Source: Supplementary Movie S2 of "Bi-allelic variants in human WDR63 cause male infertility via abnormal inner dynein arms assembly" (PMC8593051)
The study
WDR63 encodes a protein associated with the inner dynein arms, part of the machinery that bends cilia and flagella. The authors look for WDR63 variants in infertile men, make Wdr63-knockout mice with CRISPR-Cas9 (exon 10 targeted), and examine the sperm and fertility of the males.

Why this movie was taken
It belongs to the semen analysis of the mice and is the knockout recording; Supplementary Movie S1 is the wild-type counterpart. Sperm from the cauda epididymis of an adult Wdr63-knockout male were incubated in human tubal fluid medium with 10% FBS at 37 °C for 5 min and assessed with a Computer Assisted Sperm Analyzer (CASA). Single greyscale panel, no fluorescent marker. A blue rectangle and coloured dots and lines (red, yellow, blue, magenta) are overlaid on the image, presumably by the analysis software; the paper does not explain the colour code, and not every marked object need be a sperm. 100 frames, 776 × 582 pixels; frame interval, duration and scale are not given.

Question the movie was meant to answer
How many sperm are in the field, and do they move or travel, in a sample from a male lacking Wdr63?

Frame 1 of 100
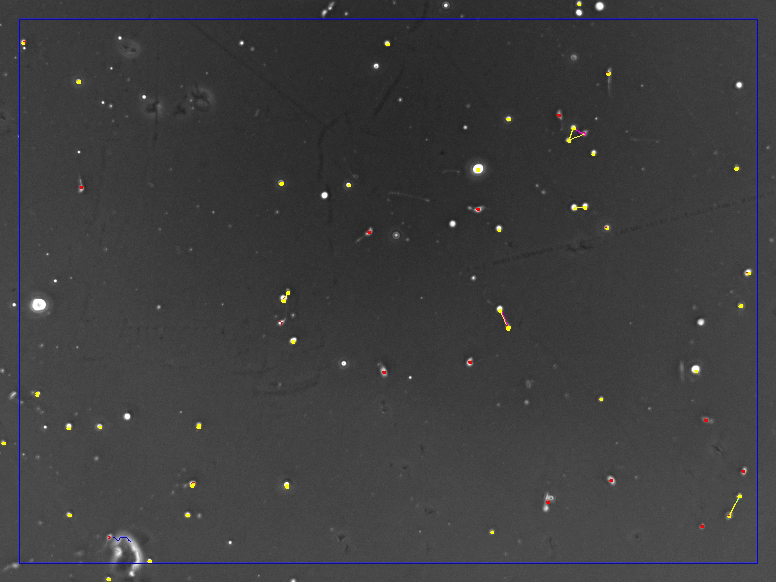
These are sperm released from the cauda epididymis, where a normal male stores them densely and fully formed. A mouse sperm has a hooked head, a mitochondria-packed midpiece and a flagellum many times longer than the head. Its axoneme bends when dynein arms, powered by ATP, slide neighbouring microtubule doublets; inner arms largely shape the bend. WDR63 is associated with those inner arms, so this recording tests whether sperm made without it are present in number and can swim once warm medium should have activated them.

The knockout sample looks sparse: roughly a dozen small, angular or elongated bodies are plausible sperm heads, among many round, refractile particles that are more likely droplets, round cells or debris. Several heads carry only a stub of about two to three head lengths. The longest clear tail, about four to five head lengths, curves away from a small head beside the large curved body. In the wild-type recording heads are the same size, yet even resting sperm show tails of seven to twelve head lengths, so these stubs suggest defective tail assembly rather than hidden tails. A pale thread lying free near the centre could be a detached tail. Low count could reflect poor sperm production, but dilution also matters.

Motility cannot be judged yet. The software's lines already join spots in this first frame, several of them between neighbouring round particles, so they are not evidence of swimming.

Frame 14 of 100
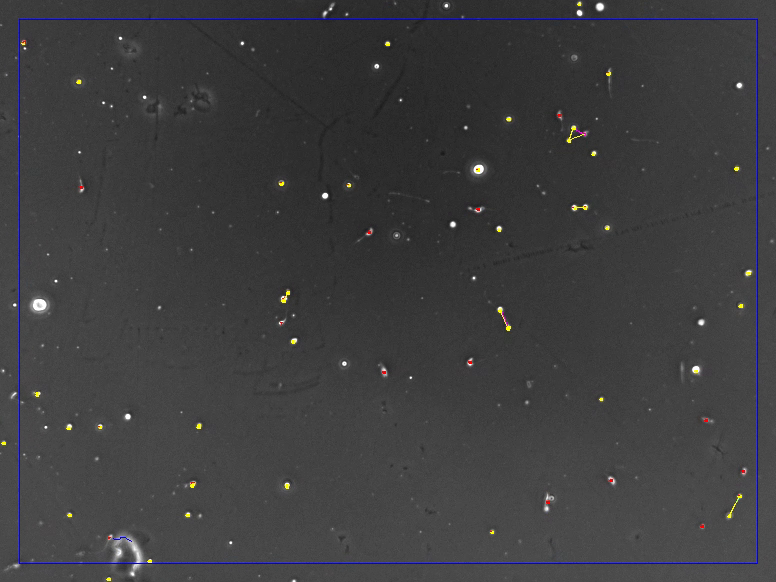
The sperm are not travelling: each plausible head keeps its place among its neighbours and its orientation from frame 1 to 14. The short extensions hold their angles too, including the straight stub on a head near the centre, so I see no flagellar bend being made or passed along. Heads stuck to the glass could explain the lack of travel, but a stuck sperm with a beating tail usually rocks its head, and none visibly does. This suggests that axonemes are missing, too short, or unable to turn dynein-driven sliding into bending. Dead or ATP-depleted sperm would look the same.

Brief software traces beside one central head and at the large curved body change shape while the objects stay put, so I would not count them as swimming. The frame interval is unknown, so slow or intermittent twitching remains possible. The pale central thread also lies still, consistent with a detached tail or a fibre.

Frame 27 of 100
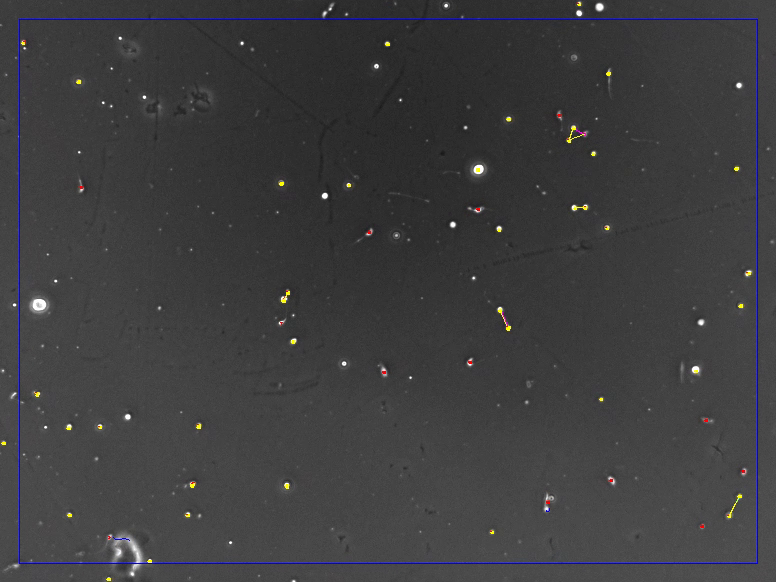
The sperm still do not swim or visibly beat. From frame 14 to 27, every plausible head keeps its position and orientation, and the stubs stay at fixed angles at each intermediate time. A beating flagellum would be caught in different phases of its bend across these samples, so missing a regular beat by chance is now less likely.

The neighbouring round particles creep by only a small fraction of a head length, and heads creep in the same direction, so this is passive settling or drift rather than propulsion. I see no tails stirring the fluid.

At the elongated head just below the large round body, a software trace appears on one side, then on the other, and disappears while the head stays put. The tracker is probably switching between bright parts of one immobile cell.

Sustained stillness fits axonemes that cannot generate bends, probably because inner-arm function or tail assembly failed without WDR63, but this view cannot separate those from cell death.

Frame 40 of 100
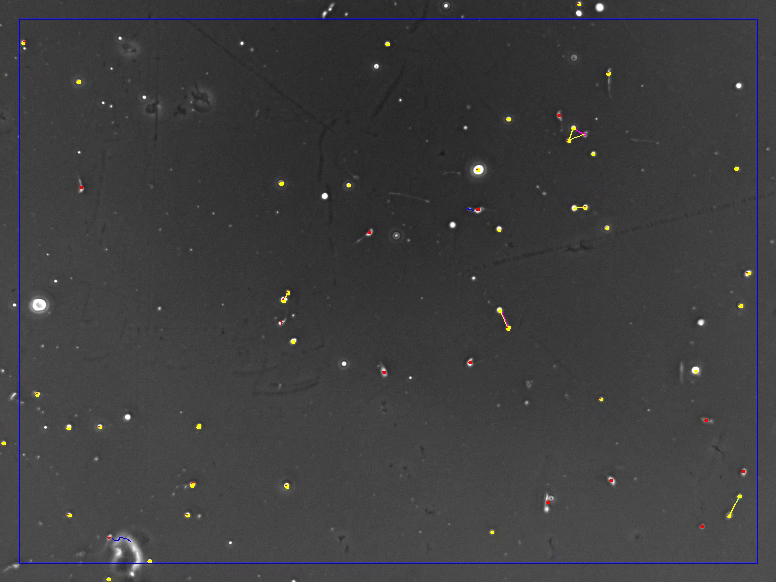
The sperm remain immotile: from frame 27 to 40 no plausible head shifts or turns, and no extension changes its bend. The most informative cell is near the upper right, where a small bright body trails a thin extension roughly three head lengths long. A normal mouse flagellum is about fifteen times the head length, so if this is a sperm, its tail is far too short, though part of it could lie out of focus. Its curve stays fixed, so even the visible stretch of tail is not producing a bend. This is more consistent with a tail that was badly built than with a normal-length one that is merely idle, but one cell is weak evidence.

A software trace returns at the elongated head below the large round body while that head stays put, which supports the earlier reading of a tracking error. Death or exhausted ATP still cannot be excluded.

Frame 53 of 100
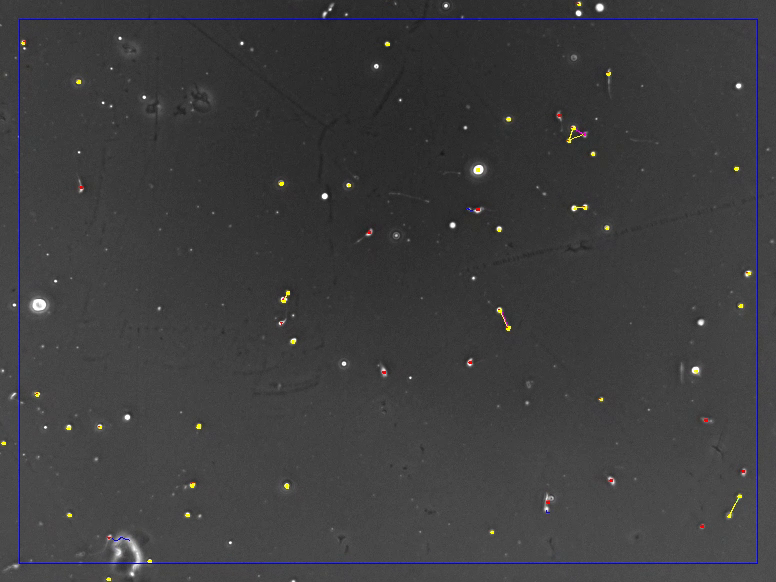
The sperm remain immotile past the halfway point of the recording. From frame 40 to 53, every plausible head holds its position and angle, and the visible extensions, including the thin tail near the upper right, keep their shape. I also see no sperm swimming into or out of the field, so there is no sign of a motile minority. Every sperm in a knockout male develops without normal Wdr63, so uniform failure is what a shared axonemal defect would produce. In the wild-type recording many sperm swim and beat, so this kind of assay can support and detect motility. That does not show that the knockout cells were alive: a sample that had died or run out of ATP could look equally uniform, and only a viability test would separate these.

Short software traces flicker at the elongated head below the large round body, at another elongated body near the lower right, and at the large curved body, but none of these objects moves. Those traces still do not report swimming.

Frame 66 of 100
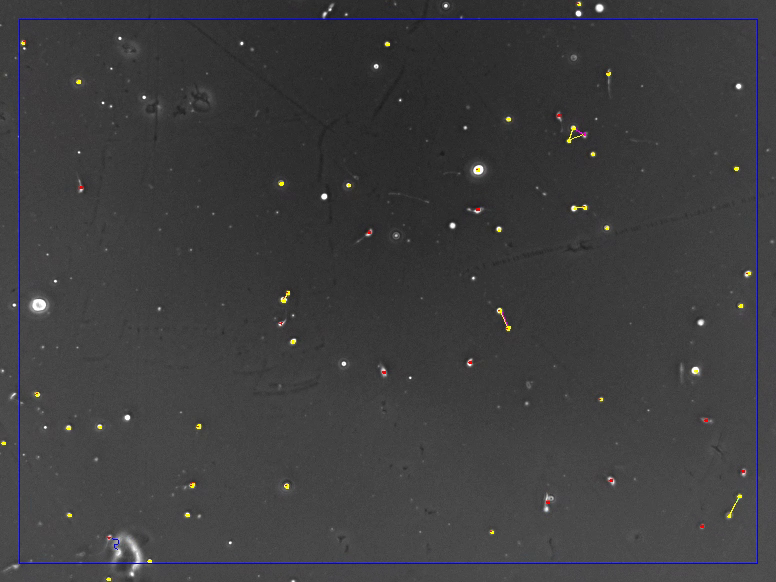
The sperm stay immotile: from frame 53 to 66 no plausible head shifts or turns, no visible extension changes its bend, and no swimmer enters. The count holds at about a dozen candidate heads, so two-thirds of the way through, the field still contains few sperm and no motile ones.

The short software traces at the elongated head below the large round body and at the body near the lower right disappear, while the one at the large curved body changes shape. All three objects stay in place, so these changes reflect tracking, not flagellar work.

One caution about frame 40: the software gives the upper-right body with the thin tail the same mark as the round particles, so its identity as a short-tailed sperm is less secure. The case for defective tails therefore rests mainly on the stubby extensions of the other heads. Their stillness fits axonemal failure without WDR63, but does not prove it.

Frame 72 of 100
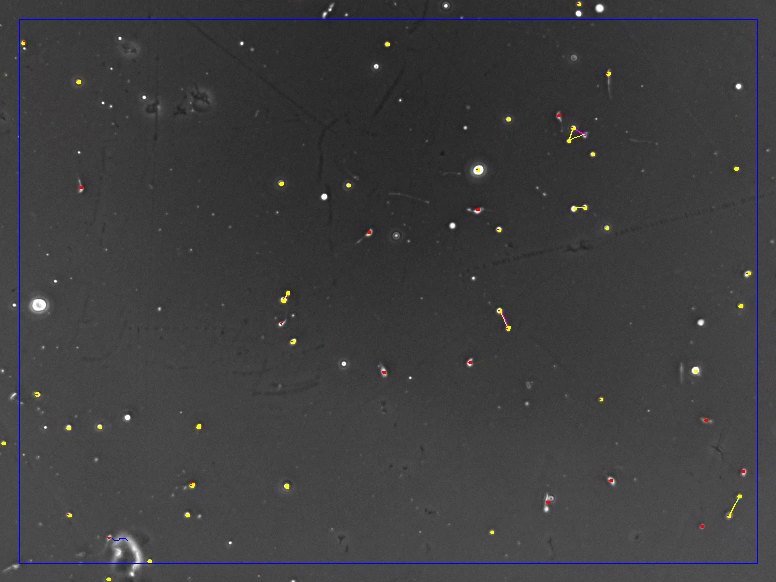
The sperm remain immotile. No plausible head shifts or turns between frames 66 and 72, and the stubby extensions hold their angles through every consecutive frame. Following them without gaps makes it harder for a brief twitch or a fast beat to have been missed between samples. In the wild-type recording, beating flagella visibly change their bends from one frame to the next, so a working flagellum here, even on a stuck cell, should have shown itself if the two were filmed at the same rate.

The only obvious changes are in the software traces. The one at the large curved body moves from a downward path to its upper edge, and the elongated head below the large round body and the body near the lower right each gain a trace for single frames. None of these bodies moves, so the traces still report no swimming.

The interval adds no new behaviour, but it strengthens the case that these cells are not producing bends at all, rather than beating weakly without progressing. Whether the axonemes failed without WDR63 or the cells are dead remains unresolved.

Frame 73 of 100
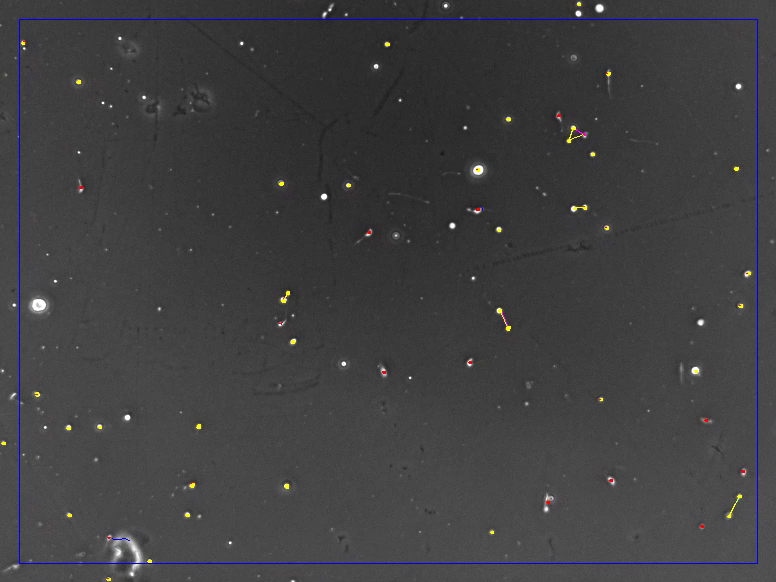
The sperm remain immotile over this single frame step: every plausible head keeps its position and angle, and the straight stub on the head near the centre neither bends nor swings. One step adds little to the gap-free stretch before it, but it gives no hint that a flagellum is starting to beat.

The elongated head below the large round body regains a short software trace without moving. Its two bright parts, one probably the head and the other a lump of midpiece, residual cytoplasm or coiled tail, keep their spacing and alignment. The tracker therefore probably shifts its estimate of the cell's centre, as before; a twitching tail would be expected to rock the cell.

The two faint threads near that cell, neither clearly joined to a head, also hold their curves. If they are detached tails, fragile head-tail connections or badly built flagella could explain them, but fibres remain possible.

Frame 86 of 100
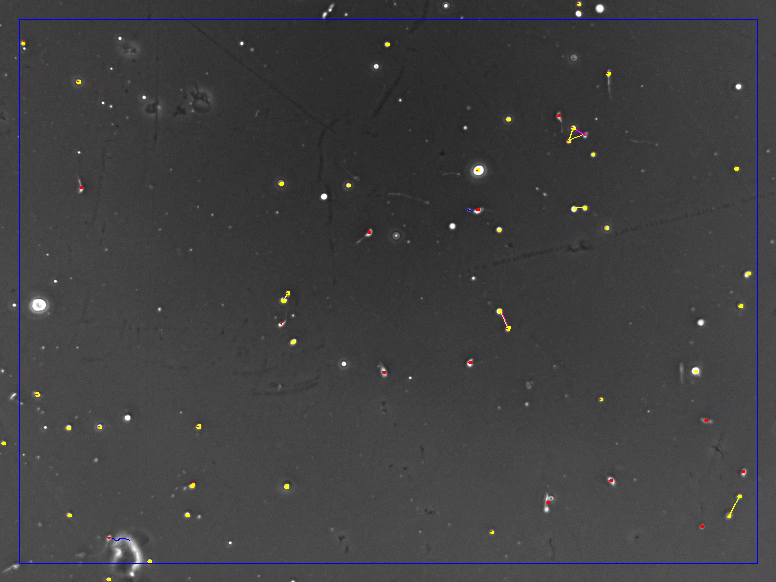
The sperm remain immotile: from frame 73 to 86 no plausible head shifts or turns, the stubs keep their angles, and no swimmer enters the field. The count also holds at about a dozen candidate heads.

The elongated head below the large round body loses its short software trace and regains one on its opposite side by frame 79, while the cell keeps its place. The same side-switching happened earlier, which supports tracking error rather than a twitching tail. The trace at the large curved body also changes shape without that body moving.

Human tubal fluid normally supplies glucose, pyruvate and lactate, so simple lack of fuel is an unlikely cause of this stillness, although dead or damaged sperm could not use it. That leans the reading slightly toward axonemes that cannot turn dynein activity into bending without WDR63, but this recording does not test viability or ATP.

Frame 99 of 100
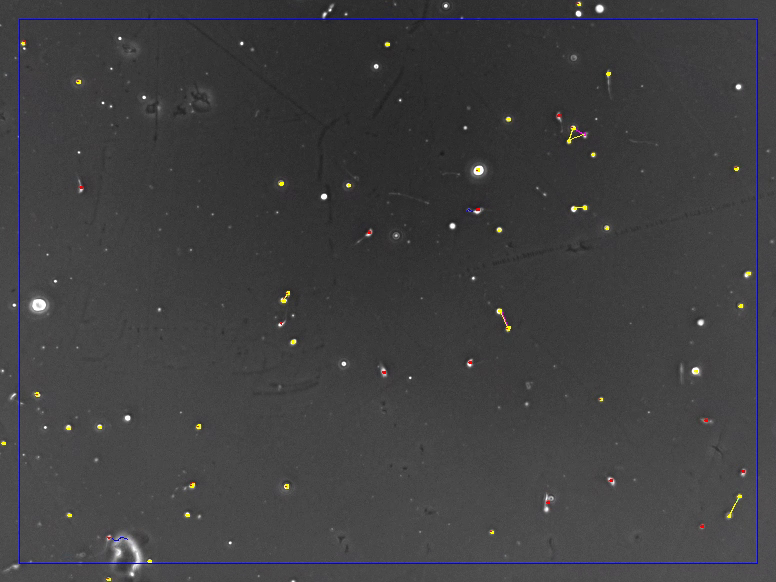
The sperm end the recording nearly as they began, few and immotile. From frame 86 to 99 no plausible head turns noticeably, no stub shows a beat, and no swimmer enters. Over the whole recording, heads, threads and round particles creep smoothly together by at most about a quarter of a head length, which is passive drift. The elongated head below the large round body keeps its small software trace on one side in almost every frame without rocking, so the trace still does not report a beat.

The field therefore holds about a dozen candidate sperm, none seen to swim or twitch. Two defects probably combine: stubby or missing tails leave little flagellum to push with, and whatever axoneme remains makes no visible bend. In other work, mice lacking the inner-arm heavy chain DNAH1 had no flagellum on about half their sperm and poor progressive motility, so inner-arm failure can accompany tail loss (PMC8635859). However, another Wdr63 mouse line, truncated near the start of the protein, was fertile with normal sperm motility (PMC4632774), so the mutation's effect may depend on the allele or compensation. Tail structure, viability and the cause of the low count need electron microscopy, a live-dead stain, and counts and histology against wild type.

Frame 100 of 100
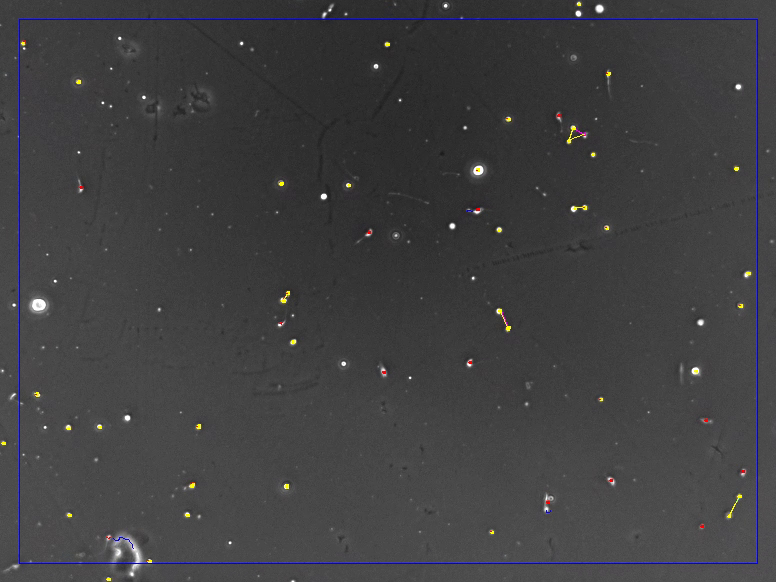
The sperm remain immotile in this last single-frame step: every plausible head keeps its position and angle, and no visible extension bends. The elongated body near the lower right gains a short software trace at its bright lower end, but the body and the small ring-shaped particle against it stay put. The tracker is probably shifting between these touching bright parts. The traces at the large curved body and at the elongated head below the large round body also change shape without movement.

A very faint thread seems to leave the compact head just right of centre, and a clearer curved tail leaves the small head beside the large curved body, so tail length varies among these cells. Both visible stretches reach only about five head lengths or less, well below most resting wild-type tails, so shortened tails remain likely. Both are still, which would fit axonemes that cannot bend without WDR63, though dead cells would look the same.

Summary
A sperm swims when dynein arms, powered by ATP, slide neighbouring microtubule doublets in its flagellum and the axoneme turns that sliding into travelling bends. Inner arms, with which WDR63 is associated, largely shape those bends. In this knockout sample about a dozen plausible sperm lie scattered among many round particles from frame 1, several with only a stubby visible extension. Through frames 14, 27, 40, 53, 66, 86 and 100, none swims, no visible extension beats and no swimmer enters. Consecutive frames between 66 and 72 also show no twitch. Heads and round particles creep smoothly by at most about a quarter of a head length over the whole recording, which is passive drift. Software traces flicker at a few bodies, such as the elongated head below the large round body, but those bodies stay put, so the traces probably reflect tracking error. In the wild-type recording, dozens of long-tailed sperm fill the field and many swim with visible beats. Sustained stillness fits axonemes that cannot generate bends without WDR63, though dead or ATP-depleted sperm would look the same. The frame interval is unknown, so these times are frame numbers only.

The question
The field holds about a dozen candidate sperm, and I saw none swim or visibly beat. For this field, the movie answers the movement question clearly: frames 1, 40, 66, 86 and 100 show the same cells in nearly the same places, and the gap-free frames 66 to 72 make a missed beat unlikely, since wild-type tails change shape from frame to frame. It answers the number question only partly. The wild-type field is far more crowded at the same apparent magnification, but some knockout candidates may be debris and the dilutions are not given, so the sample is sparse without proving low sperm production. The movie does not show why the sperm are still; that needs a viability test. Another Wdr63 mouse line was fertile with normal motility (PMC4632774), so the cause should also be checked by rescue or a second allele.

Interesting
First, several heads carry only a stub of two to three head lengths, and the clearest tail, on the small head beside the large curved body, reaches only four to five. Resting wild-type sperm show seven to twelve head lengths, so losing WDR63 may disturb tail assembly as well as beating. I am fairly confident that visible tails are short, less so about why, because the thinnest ends may be hidden. Acetylated-tubulin staining and electron microscopy would test it.

Second, a few thin threads lie free of any head, for example near the centre and toward the upper right. They are shorter than most wild-type tails and could be tails detached at a weak head-tail junction, or just fibres. My confidence is low. Tubulin and DNA staining would identify them, and comparing fresh with gently handled samples would show whether breakage is mechanical.

Third, round particles far outnumber plausible sperm. Some could be shed immature germ cells or cytoplasmic residues, hinting at disturbed sperm formation, but droplets or medium debris are equally possible. My confidence is low. DNA and germ-cell marker staining, a medium-only control and testis and epididymis histology would separate these.

